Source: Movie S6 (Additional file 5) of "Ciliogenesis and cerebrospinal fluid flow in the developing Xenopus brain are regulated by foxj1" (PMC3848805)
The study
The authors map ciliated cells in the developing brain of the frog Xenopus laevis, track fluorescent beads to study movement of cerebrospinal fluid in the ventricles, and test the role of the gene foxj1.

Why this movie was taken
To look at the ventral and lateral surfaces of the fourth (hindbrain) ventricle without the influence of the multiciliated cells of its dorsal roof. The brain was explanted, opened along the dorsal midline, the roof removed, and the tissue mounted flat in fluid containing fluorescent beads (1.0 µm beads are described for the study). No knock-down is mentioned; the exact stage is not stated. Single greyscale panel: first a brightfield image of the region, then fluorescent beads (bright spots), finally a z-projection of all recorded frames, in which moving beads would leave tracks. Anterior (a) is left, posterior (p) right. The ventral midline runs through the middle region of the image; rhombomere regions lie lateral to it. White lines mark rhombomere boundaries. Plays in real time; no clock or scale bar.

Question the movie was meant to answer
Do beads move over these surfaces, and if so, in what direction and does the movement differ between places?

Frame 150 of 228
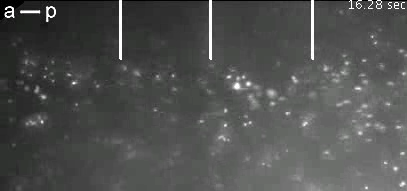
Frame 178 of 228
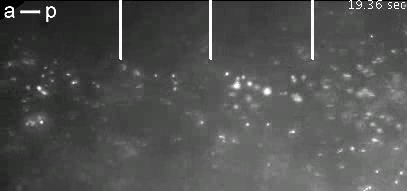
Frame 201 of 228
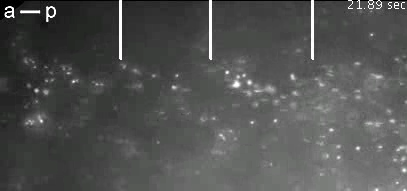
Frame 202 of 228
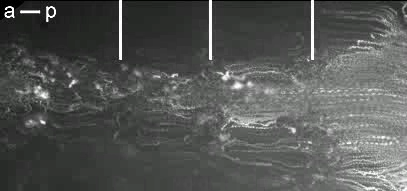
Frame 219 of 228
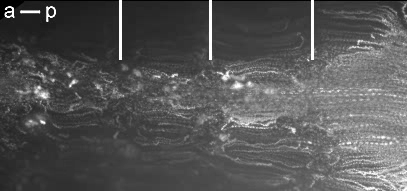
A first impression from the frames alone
Near-surface flow is compartmentalised by rhombomere: lateral tracks bow within a segment and tangle or break near its boundaries. The projection shows gently bowed lateral tracks inside the rhombomere, crowding or tangling near the marked boundaries, while midline tracks run through them. If real, the segmental plan of the hindbrain would also pattern local fluid transport. Boundary cells might differ in cilia number, motility or polarity, or boundary ridges might steer fluid passively. A few tracks cross obliquely, so the barrier is partial. Focus changes over relief could produce part of the pattern.

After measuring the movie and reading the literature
Lateral brain-fluid flow breaks at a segment boundary
In one opened frog tadpole hindbrain, beads drifting tailward beside the midline are clearly interrupted at one of three marked segment boundaries and only ambiguously at the other two, a pattern the authors had already reported.

The floor of the tadpole hindbrain carries fluid tailward, fast along the midline and slowly on either side. The first reader saw side currents divided at rhombomere boundaries in the final projection. In the raw frames this holds firmly at only one of three marked boundaries, the middle one, in one explant.

Tracking alone suggested all three: 0, 1 and 16 lateral tracks cross the lines, against 44 to 303 inside segments, also in rows clear of the drawn lines. On the upper side, however, a comb shifted 17 pixels fits better. A test without tracking asked whether bead signal travels past each line. At the middle line lateral signal hardly passes (0.04-0.05, near shuffle) while midline signal does (0.28). At the last line lateral signal passes (0.09-0.15) about as well as in the segment before it, and the first line shows no clear dip. Many breaks there are probably fast beads lost by the tracker. Midline tracks, too, are cut somewhat at the last line (0.34 crossing against 0.69), which speaks for tracker loss.

The curves differ between segments, and part of the tangle behind the middle line is slow or stuck beads. Beads do not slow before their tracks end, so 'barrier' is too strong.

The likeliest cause is the authors' own: bands of long motile cilia disturb and restart the flow. Their images show long cilia at boundaries and short ones between, and loss of boundary cilia after foxj1 knock-down. The cause is untested here: cilia are not visible and no roofless knock-down explant is shown. Surface relief taking beads out of focus is a close rival. Tracks behind the lines start dim, which fits, but tracks do not dim before ending, which does not. Placement of the lines cannot be checked: the brightfield profile does not mark them.

The finding is not new. The Results say lateral flow 'was interrupted and re-initiated by the motile cilia at the rhombomere boundaries', and the legend says this is 'best seen in the final z-projection', the very frames chosen. The two other movies show other surfaces and cannot test repetition. Later frog papers, read in passages, describe larger flow fields. What this check adds is a caution: the projection looks interrupted at several boundaries, but only one survives a test that does not depend on tracking.

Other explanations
1. Surface relief or focal loss, with beads passing out of a single plane: about 35%. For: tracks starting behind 210 and 312 start dim (0.80, n=56 and 0.82, n=179, of their own median brightness; 0.95, n=23, for tracks already present at the first frame), as if rising into focus or being newly detected. Against: tracks do not dim before ending (0.98 at 210, n=28; 1.11 at 312, n=56; elsewhere 0.99, n=70), and bead image width is not consistently larger at the lines.
2. Tracker loss of fast or dim beads: the probable main reason for many breaks at 312 and perhaps 120, where the tracking-free passage test shows no clear dip; about 10% for x=210, where that test agrees with tracking. The drawn lines themselves are excluded by line-free rows.
3. Lines drawn where tracks break: about 5%. Alignment could be circular; the brightfield column profile does not mark the lines and no boundary marker is given in the passages read.

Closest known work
PMC3848805 (opened, source) is the nearest: same movie, same claim, same mechanism. Left as new: only counts, the comparison with the midline, and the finding that 1 of 3 boundaries passes all tests. PMC7731788 (opened, passages): Xenopus flow fields, cilia populations polarise flow within a compartment; no rhombomere match in the word search. PMC6470164 (opened, passages): regional Xenopus flow fields, one near the ZLI; coarser, intact brain, no rhombomere match. PMC3350447 (opened, passages): dorso-ventral flow in the Xenopus fourth ventricle; no rhombomere match. PMC7017332 (opened, passages): review of flow modules in mouse third-ventricle explants; different place and multiciliated cells. PMC4938926, PMC10911165, PMC11906067: search openings only, not opened; boundary-cell biology.

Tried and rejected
Break at all three boundaries: not upheld; the tracking-free passage test supports x=210 only. Beads slowing before the boundary: rejected (end/median speed 1.05 and 1.11). Dimming before track ends: not found. Uniform bow: rejected. Consistent speed change within a segment: rejected (faster in the posterior half in 36%, 51% and 70% of lateral tracks in the first, second and third segments). Focus blur at the lines: no consistent widening. Step medians in a check mixed stuck and moving beads and were replaced by per-track medians. Tests that cannot be run here: depth tracking, a boundary marker, cilia imaging, repeat explants, roofless foxj1-morphant explant.

